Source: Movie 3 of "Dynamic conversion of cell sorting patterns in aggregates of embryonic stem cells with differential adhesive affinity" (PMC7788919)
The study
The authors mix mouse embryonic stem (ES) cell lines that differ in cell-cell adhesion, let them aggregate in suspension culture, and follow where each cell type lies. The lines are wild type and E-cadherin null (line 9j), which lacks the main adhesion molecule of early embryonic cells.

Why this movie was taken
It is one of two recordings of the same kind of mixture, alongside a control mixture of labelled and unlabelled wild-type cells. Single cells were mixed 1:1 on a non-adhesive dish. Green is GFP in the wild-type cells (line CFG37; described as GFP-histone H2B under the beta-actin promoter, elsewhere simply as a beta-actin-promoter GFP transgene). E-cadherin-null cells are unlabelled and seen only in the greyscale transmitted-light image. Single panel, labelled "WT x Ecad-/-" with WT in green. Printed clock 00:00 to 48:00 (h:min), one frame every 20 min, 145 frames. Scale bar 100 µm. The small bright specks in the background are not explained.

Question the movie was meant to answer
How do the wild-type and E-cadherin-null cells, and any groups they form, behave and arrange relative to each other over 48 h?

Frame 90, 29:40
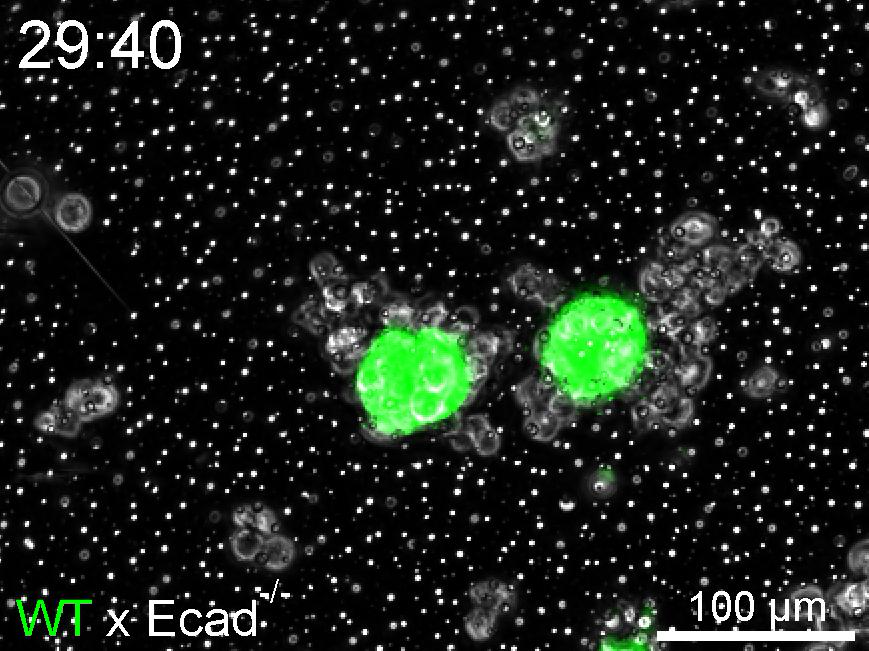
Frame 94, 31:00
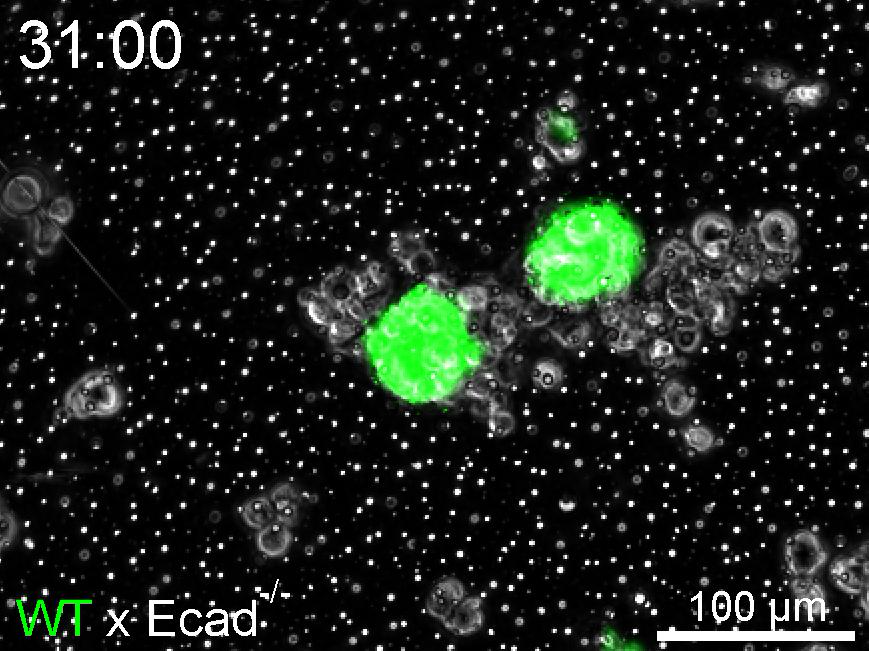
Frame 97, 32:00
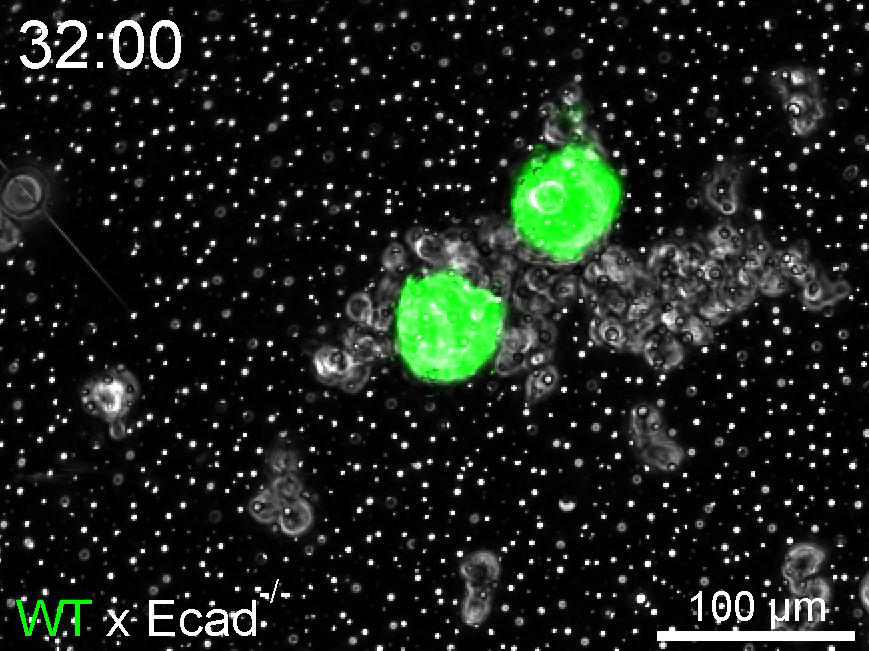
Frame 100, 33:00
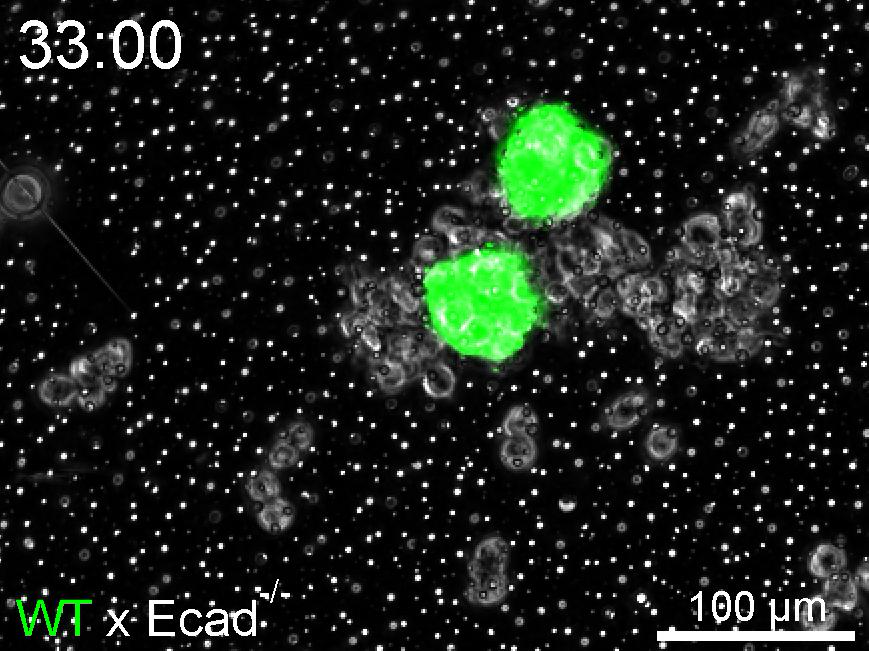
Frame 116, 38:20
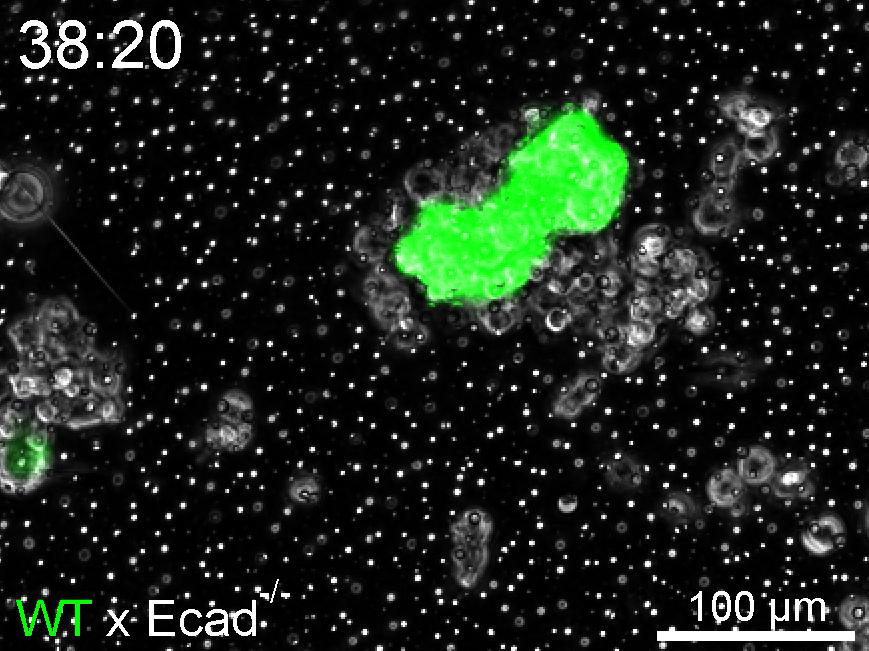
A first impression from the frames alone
Wild-type cores wait hours across a null-cell layer, then join within about 20 minutes. Frames and notes: the cores lie about 75-85 µm apart, centre to centre, with unlabelled cells between them from about 32:40 to 36:40. An 18 µm GFP-positive neck is present at 37:00 and is about 40 µm wide by 38:20. Inference: the null layer acts like a draining film that blocks coalescence until the wild-type surfaces touch, so bystander cells rather than wild-type cohesion would set when tissues merge. The same null cells first bridged the aggregates, so they may both bring cores together and keep them apart. This is one event in projection.

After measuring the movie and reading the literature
Wild-type cores pause near each other, then merge
In one recorded case, two wild-type stem-cell clumps stayed about one to two cell widths apart for hours with non-sticky mutant cells seen between them before joining, but both labelled pairs measured in the all-wild-type control also waited, so the pause cannot be pinned on the mutant cells.

The tests that would settle the cause, depth imaging of labelled null cells and many matched pairs, cannot be run on these movies, and the one available control speaks against the first reader's reading. What follows concerns one fusion event in a null mixture and two in a wild-type mixture.

Two wild-type cores, each partly wrapped in E-cadherin-null cells, come close, hesitate and fuse. The hesitation is real. The gap between green edges fell to 21 µm at 32:40, stayed at 15-23 µm from 33:00 to 36:00, then closed to 12 and 8 µm; at 37:00 the cores were one object at every threshold. The neck was 18 µm wide at first and 41 µm by 38:20. Rounded unlabelled cells lie in the projected gap during the wait. Twenty minutes is the joining step; closing took nearer an hour.

If null cells were what held cores apart, all-wild-type pairs should not wait. In Movie 1, two of two measured pairs did. One hovered near 30 µm for over an hour, then joined within three frames; the other spent 5.0 h within 25 µm. The match is imperfect, and part of it favours the barrier idea. The first pair, nearer in size, spent only 0.3-0.7 h within 25 µm, against 4.3-4.7 h in the null mixture. The second is smaller, its gap holds unlabelled wild-type tissue, and its time within 20 µm depends on threshold.

No draining was measured: brightness between the cores dipped and recovered rather than falling steadily, and null cover facing the gap was still high just before joining. That is also what a barrier would show until it gives way, so it does not decide the matter. The pair turned about 11 degrees in its last hour before joining and met on the flanks, as loosely tethered bodies jostling would. One plane cannot show where null cells lay in depth.

After joining, the null-mixture body rounded more slowly (3.4 h against 0.8 and 1.3 h); this too could favour an effect of null cells, but sizes and unlabelled fractions differ.

The paper reports that cores fuse with null cells left outside and calls this movie fusion of two spheroids. In the passages and Figs 2-4 examined the wait is neither timed nor plotted. Simulated sorting by encounter and coalescence of rounded domains is the nearest frame beyond it. What is left is a timed example of spheroid fusion, with a barrier role for null cells open and unproven.

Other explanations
1) Null cells as a barrier that must be displaced (first reader). About 25%. For: 1 of 1 event has null cells seen in the gap until the last frames; the wait at <=25 µm is longer than in WT1. Against: 2 of 2 control pairs also wait, one as long at <=25 µm; no thinning measured; no depth. Decisive tests (labelled null cells in 3D, several mixing ratios, many matched pairs) cannot be run here. 'Draining film' specifically is unsupported. 2) Projection: cores at different heights, or the gap open above or below the null cells. About 12% as main cause; one plane cannot exclude it. 3) GFP threshold or display artefact: <3%; joining frame is the same for all masks. 4) Slower rounding in the null mixture, a separate lead: tau 3.4 h against 0.8 and 1.3 h, or 0.75 against 0.24 and 0.55 h per 10 µm of radius. This goes in favour of null cells slowing fusion, but is 1 event against 2, with different sizes and unlabelled fractions.

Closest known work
Nearest: PMC7788919 (opened, source), same event, fusion of cores with null cells outside; what is left is the timing of one wait and its comparison with two control pairs. PMC8389523 (opened at passages): simulated sorting by diffusion and coalescence of domains, with rounding faster than encounter at late times; same idea of slow encounter then fusion, but no single pair timed across a layer. PMC7387529 (opened at passages): spheroid fusion rate depends on outer layer and matrix; pure spheroids, no bystander layer. PMC3280994 (opened at passages): growth of homotypic clusters in co-culture; no wait at a gap in the passages read. PMC3925315 (opened at passages): earlier sorting of these lines by the same group; no core-fusion timing in the passages read.

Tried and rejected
Threshold dependence of joining in the main movie: none for the joining frame. Loss of null cover in the gap before joining: not seen; the same measure does find sparse cover where it can be seen (far side of the upper core 0.25-0.48 against 0.60-1.00 facing, frames 98-111). Satellite joining in Movie 2: contact appears and disappears over frames 76-84 and the objects leave the crop in several frames, so not used as a wait. Early small-cluster merges in the main movie: identities ambiguous between frames. Rounding times: suggestive but confounded. Five literature searches found no timed delay across a bystander layer; weak evidence of absence. Not run for lack of calls: Movies 4-7.

